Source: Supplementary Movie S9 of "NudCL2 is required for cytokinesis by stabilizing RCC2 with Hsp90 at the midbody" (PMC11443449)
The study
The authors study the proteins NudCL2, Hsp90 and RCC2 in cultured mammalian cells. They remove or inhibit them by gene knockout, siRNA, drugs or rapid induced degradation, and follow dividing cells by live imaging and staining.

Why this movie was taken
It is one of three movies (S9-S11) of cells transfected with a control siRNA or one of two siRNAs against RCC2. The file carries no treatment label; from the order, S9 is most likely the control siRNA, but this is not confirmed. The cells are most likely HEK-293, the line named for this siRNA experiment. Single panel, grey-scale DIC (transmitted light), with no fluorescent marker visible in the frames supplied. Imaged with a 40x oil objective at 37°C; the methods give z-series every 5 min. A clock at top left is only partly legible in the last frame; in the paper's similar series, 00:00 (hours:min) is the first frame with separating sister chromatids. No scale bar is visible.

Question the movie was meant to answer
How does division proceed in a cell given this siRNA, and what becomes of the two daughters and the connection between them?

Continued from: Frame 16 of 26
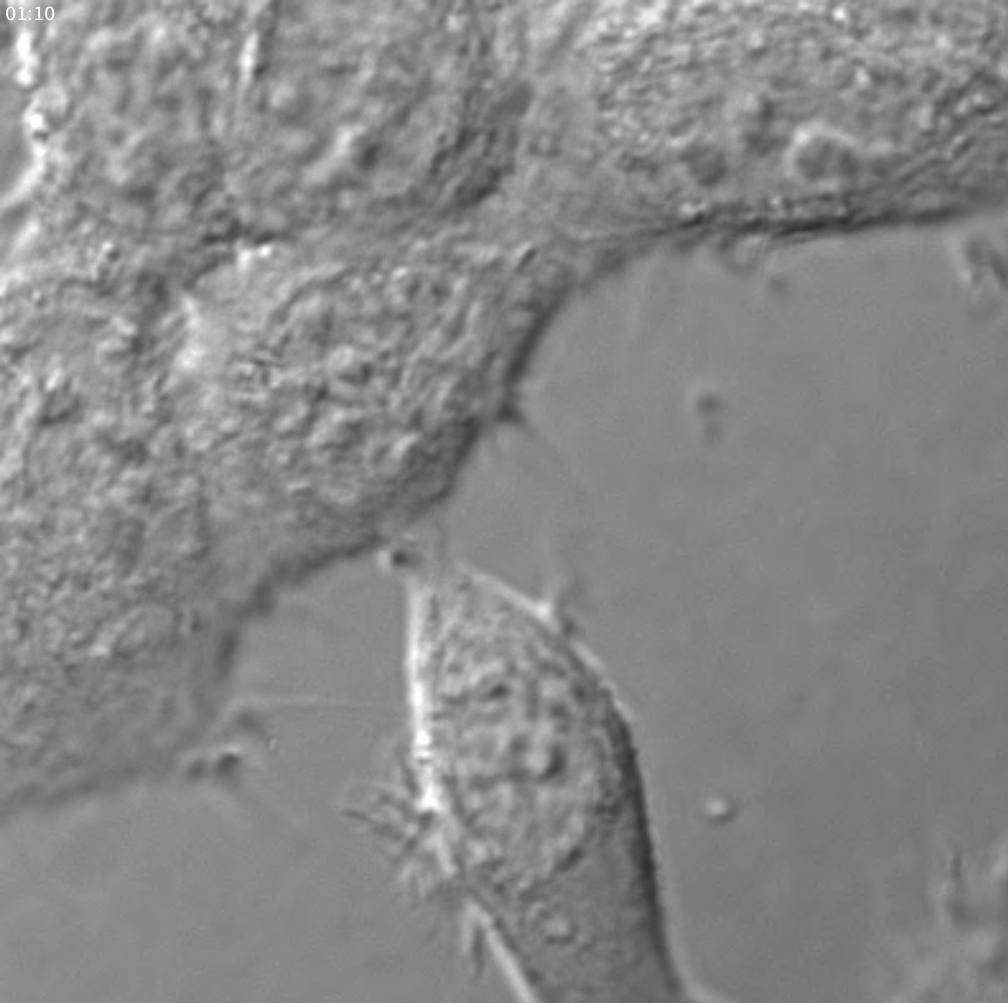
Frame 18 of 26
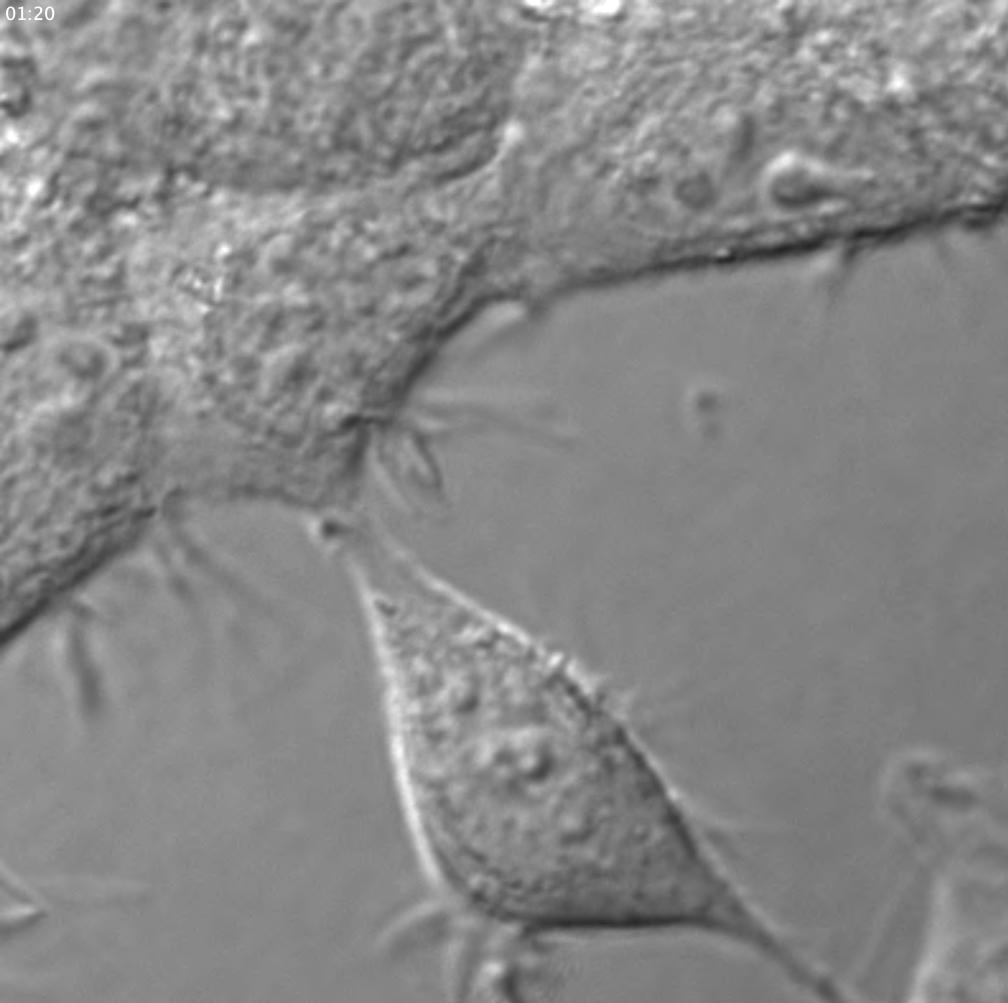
The daughters are now pulling against a junction that still holds, with no abscission visible by 01:20. The knot stays between them and moves with them, supporting a midbody in a very short bridge. The upper daughter's margin draws into a granule-poor point beside it, and the lower daughter's apex, blunt at 01:10, tapers toward it. A faint strand beside the knot could be membrane contact rather than bridge.

The lower daughter pulls in its broad far end by 01:15, leaving a thin tether, then becomes a teardrop whose bulging base has flattened to a nearly straight edge by 01:20. The elongation I called probable polarisation was therefore transient; actomyosin probably contracts between a few firm adhesions.

The earlier joint advance also breaks up. The upper daughter's free flank and the left neighbour withdraw, leaving fine fibres, probably retraction fibres on persisting adhesions, while the right neighbour keeps advancing. These shifts probably load the junction, but mechanical pull alone need not cut it: in HeLa cells, high bridge tension inhibits ESCRT-III abscission (PMC9730121).

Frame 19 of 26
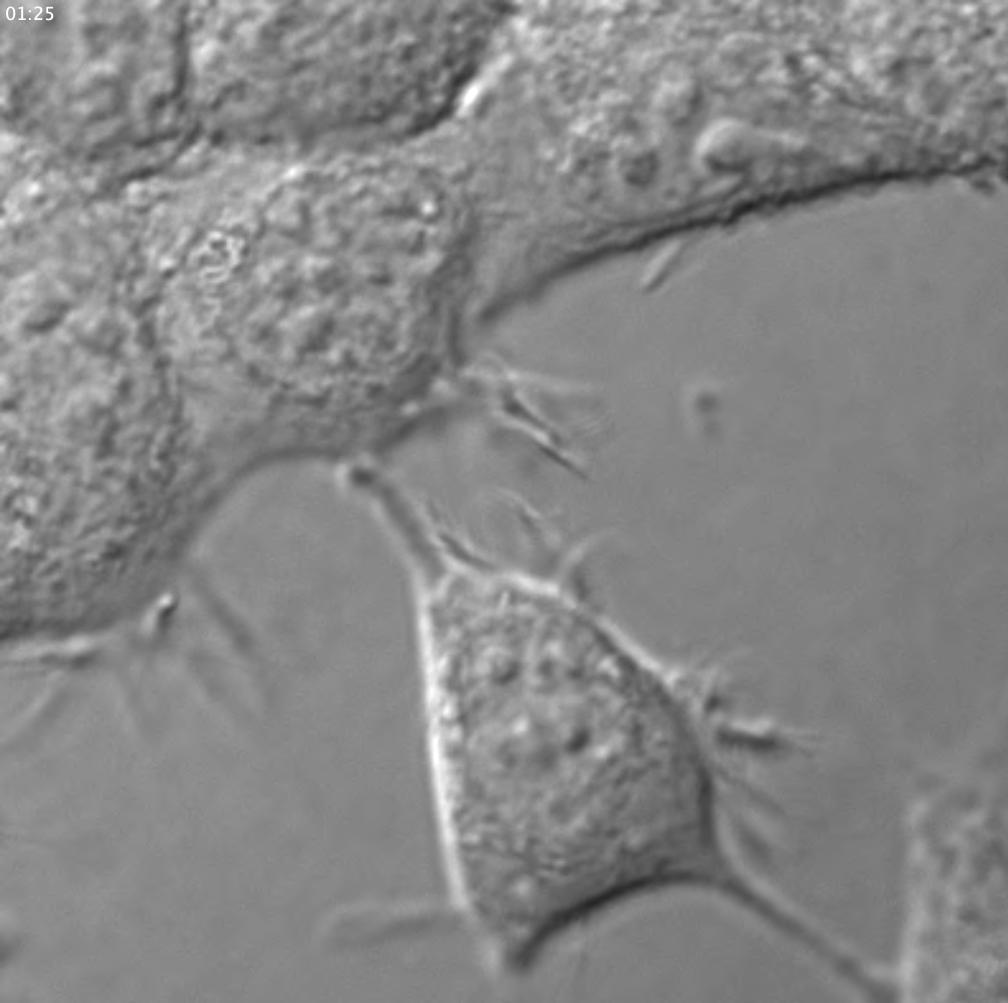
The daughters are drawing apart and have re-exposed the bridge, which still holds at 01:25. The lower daughter's tapered apex empties into a narrow, nearly straight stalk ending in the knot, probably as cortical contraction moves cytoplasm back into the body. The upper daughter's margin retreats too, carrying the knot with it. Its edge now forms two inward-curving arcs that meet at the knot, a sign that the junction bears load.

The faint strand beside the knot is gone, so the knot is the only clear link left. Earlier the visible stalk lay on the upper daughter's side of the knot; now it lies on the lower daughter's side, fitting a midbody whose two arms are covered or exposed as the cells move. DIC can't exclude cut microtubules or a severed but adhering membrane.

The upper daughter now clearly shows a rounded nucleus with nucleolus-like bodies, so both daughters have probably rebuilt their nuclei while still joined.

The lower daughter's base now arches inward between a sharp corner and the long tether, supporting actomyosin contraction between firm adhesions, while spikes on its free flank are probably filopodia or retraction fibres.

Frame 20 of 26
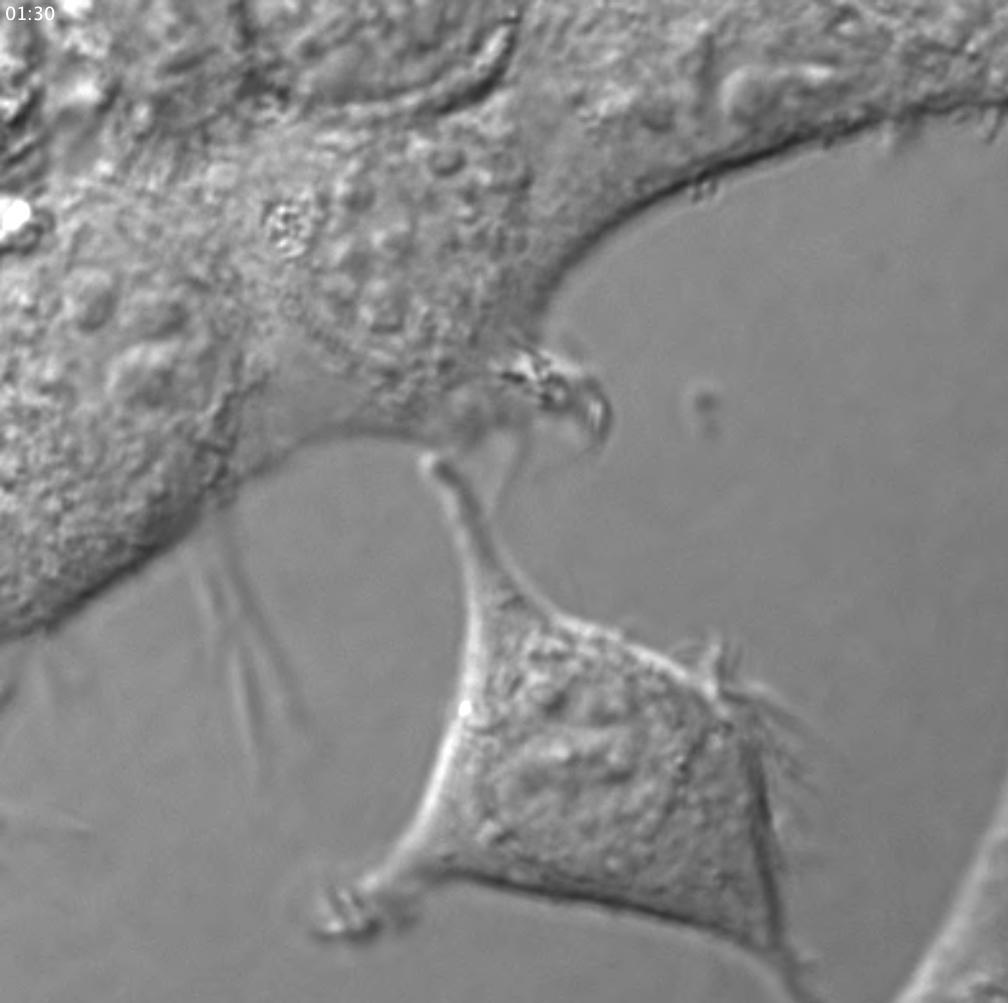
The bridge still holds at 01:30, with the knot keeping its place beside the upper daughter's edge. The knot moves sideways with that cell's nucleus and dark granules, but the left neighbour and the lower daughter's body shift the same way, though less. Much of the movement is therefore shared across the field and says little about pull through the bridge. DIC still can't tell a continuous bridge from a cut but adhering one. The stalk broadens at its base as granular cytoplasm re-enters it, so its emptying at 01:25 was partly reversible.

The lower daughter spreads again. The sharp corner of its base becomes an arm with a ruffled tip, probably Rac-driven actin finding new adhesion. The base flattens while the flank beside that arm bows inward, as expected of a contractile edge slung between the arm and the bridge.

The upper daughter replaces its spikes near the knot with a curled ruffle. A faint strand reappears from there to the stalk, probably a membrane contact or retraction fibre. The left neighbour's edge smooths, leaving fibres behind.

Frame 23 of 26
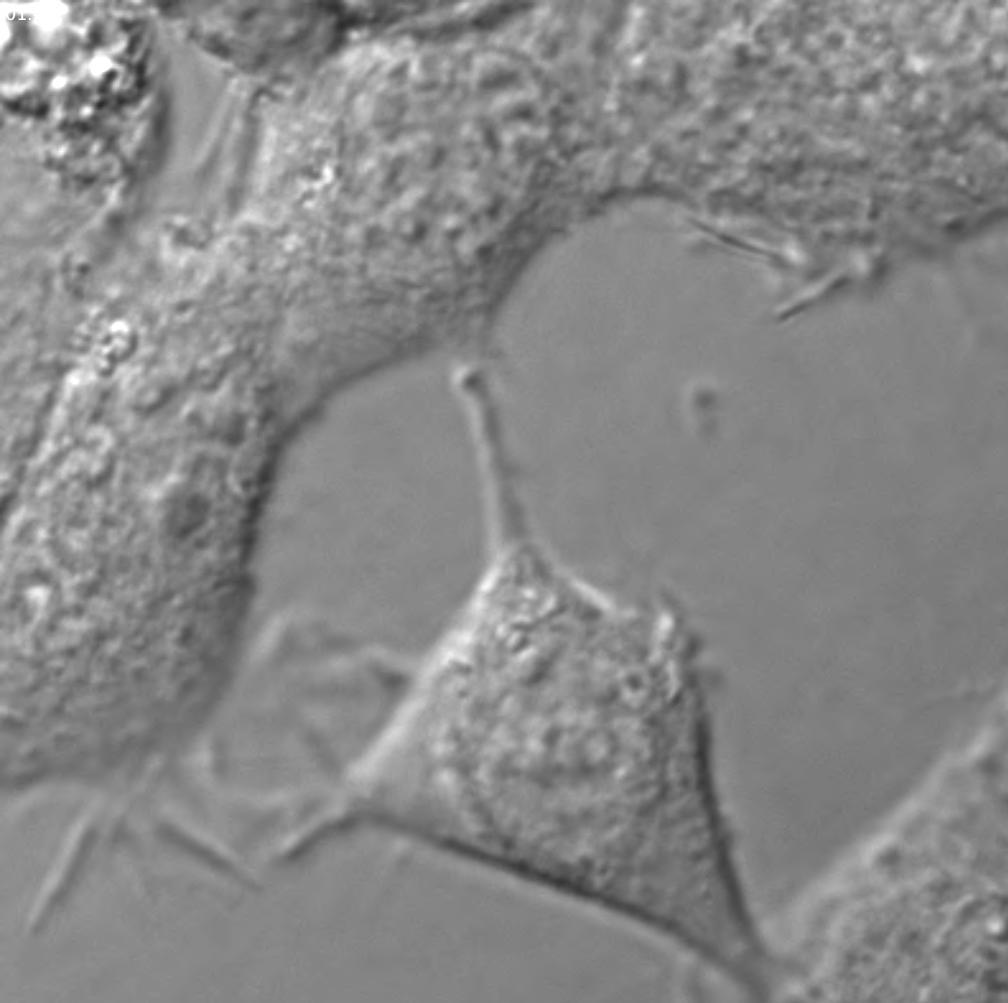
The bridge still holds at about 01:45, probably through a midbody that is being uncovered on both sides. As the upper daughter's margin withdraws, the knot follows it and the lower daughter's stalk grows longer and slimmer. From 01:40 that margin tapers into a faint, short link to the knot. The knot therefore sits just outside the upper daughter's edge, and the link is probably the bridge's second arm. Its faintness could mean thinning before abscission, but DIC can't show ESCRT-III, microtubules or whether the membrane is already cut.

The upper daughter's ruffle shrinks and is gone by 01:40, along with the side strand, supporting a passing membrane contact. The lower daughter instead gains footholds: its ruffled arm broadens, then ends in a spike, while fine processes and thin membrane now span the gap to the advancing left neighbour. Another neighbour advances to its tethered corner. These contacts probably anchor its pull on the bridge.

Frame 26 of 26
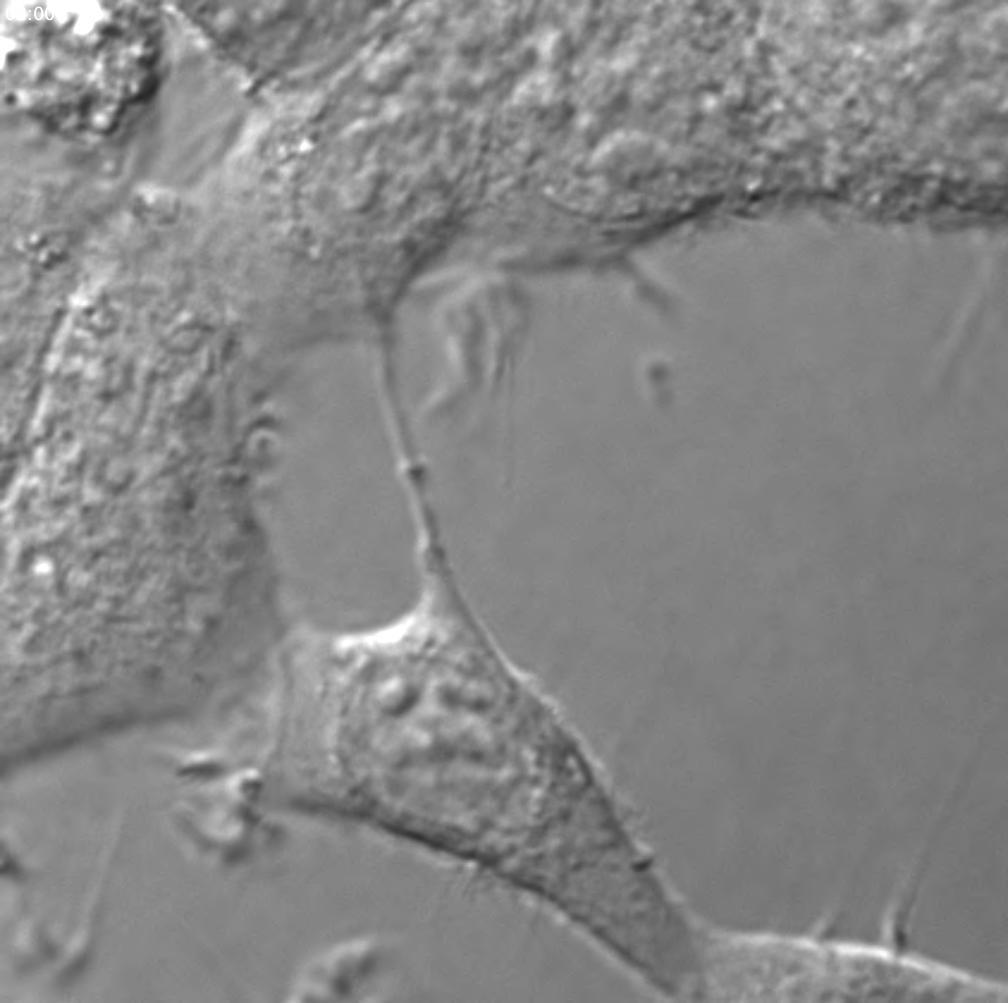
The daughters end the movie still joined, with both arms of the bridge now exposed. The upper arm, barely visible at 01:45, lengthens steadily to 01:55 and then about doubles by 02:00, leaving the knot about midway along a thin strand. The lower arm meanwhile shortens by roughly a quarter, so the whole bridge grows much less than the upper arm, and mostly in the last five minutes. This strongly supports the knot as the midbody and confirms the second arm. A small swelling nearer the lower daughter is probably trapped cytoplasm or membrane, though it could mark remodelling before a cut.

The lower daughter supplies part of the pull. By 01:50 its lamella reaches the left neighbour, and by 01:55 it stretches between two neighbours with ruffles on its free side. By 02:00, as the bridge extends, those ruffles are gone, the contact with the left neighbour has narrowed and the bridge-side margin bows inward, probably under actomyosin tension. Its nucleus with nucleolus-like bodies suggests G1 entry.

Cleavage therefore held, with no furrow regression or visible abscission two hours after anaphase onset. In HeLa cells the bridge microtubules are cut on average about 90 minutes after furrow ingression and the membrane later still (PMC10908825), so persistence alone does not reveal a defect or the siRNA used.

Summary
A dividing human cell parts its chromosomes, lets the spindle direct an actomyosin ring to cleave it, then rebuilds adhesions while a midbody-containing bridge holds the daughters together until ESCRT-III cuts it. DIC shows the shapes; the molecules come from other work.

Here the rounded cell was probably in metaphase in the opening frame. Its chromatids had already parted by 00:00, a furrow formed by 00:10, and a short stalk remained by 00:20, with polar blebbing rising and then subsiding. From 00:20 to 01:00 the daughters respread, the upper one steadily among neighbours, the lower one in bouts of spreading and contraction. The stalk slimmed by 00:50, and a knot, the likely midbody, appeared by 01:00. The bridge was almost lost to view by 01:10. As the cells drew apart, the lower arm was re-exposed at 01:25 and the upper arm lengthened until 02:00, when a thin strand still linked the daughters. Re-formed nuclei with nucleolus-like bodies, in the lower daughter from 01:10 and clearly in the upper by 01:25, suggest G1 entry before separation.

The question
The movie largely answers the question, except for the final cut. Cleavage proceeded promptly and held: the furrow closed to a stalk by 00:20 (frames 4-6), both daughters respread (frames 10-14), and they did not re-fuse. The bridge persisted, was hidden or shortened (frame 16), then re-exposed (frame 19) and stretched, with both arms visible at 02:00 (frame 26). No break was seen. DIC cannot exclude cut microtubules or a severed membrane that still adheres; in HeLa cells the microtubules are cut on average about 90 minutes after furrow ingression, well before the membrane (PMC10908825).

The sibling movies make the control siRNA much more likely here. In S10 and S11 the furrow also closed to a narrow neck by about 00:15, but the daughters stayed rounder, no long bridge formed, and from roughly 01:20 their outlines merged until one cell body seemed to remain by 02:00. S1, a separate series, kept a stretched bridge to at least 02:20, as S9 does to its end. The contrast suggests that RCC2 loss lets a furrow that has closed reopen, rather than stopping it from forming. The files are unlabelled and show one division each, so this needs many cells and a membrane marker to confirm fusion.

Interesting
1. The bridge nearly vanished at 01:10 and reappeared from 01:25. A vanished bridge may therefore be scored as abscission when it is only covered by a daughter or merged into its margin. That it reappeared is clear; how it was hidden is less certain. Membrane and tubulin markers, with photobleaching or a diffusible dye to test continuity, would separate these from a real cut.

2. The bridge extended sharply from 01:55 to 02:00, as the lower daughter lost its ruffles and narrowed its contact with the left neighbour. From 01:45 to 01:55, while that daughter gained footholds, the whole bridge grew only slightly. Contraction against adhesions, rather than spreading itself, may load the bridge; with one pair I am only moderately confident. In HeLa cells bridge tension inhibits abscission (PMC9730121), so this pull could prolong the link. Traction-force microscopy or cutting the contacts by laser, with an ESCRT-III reporter, would test it.

3. The daughters respread differently: the lower one, with few neighbours at first, repeatedly spread and contracted (00:25-01:30). Neighbours may stabilise post-mitotic spreading, or the daughters may inherit unequal adhesions. RCC2 associates with integrin complexes (PMC4510650), so the rounder daughters in S10 and S11 might reflect weak spreading as well as a bridge fault. I am unsure. Imaging paxillin and myosin II in many pairs, with and without RCC2, at controlled density could distinguish these.

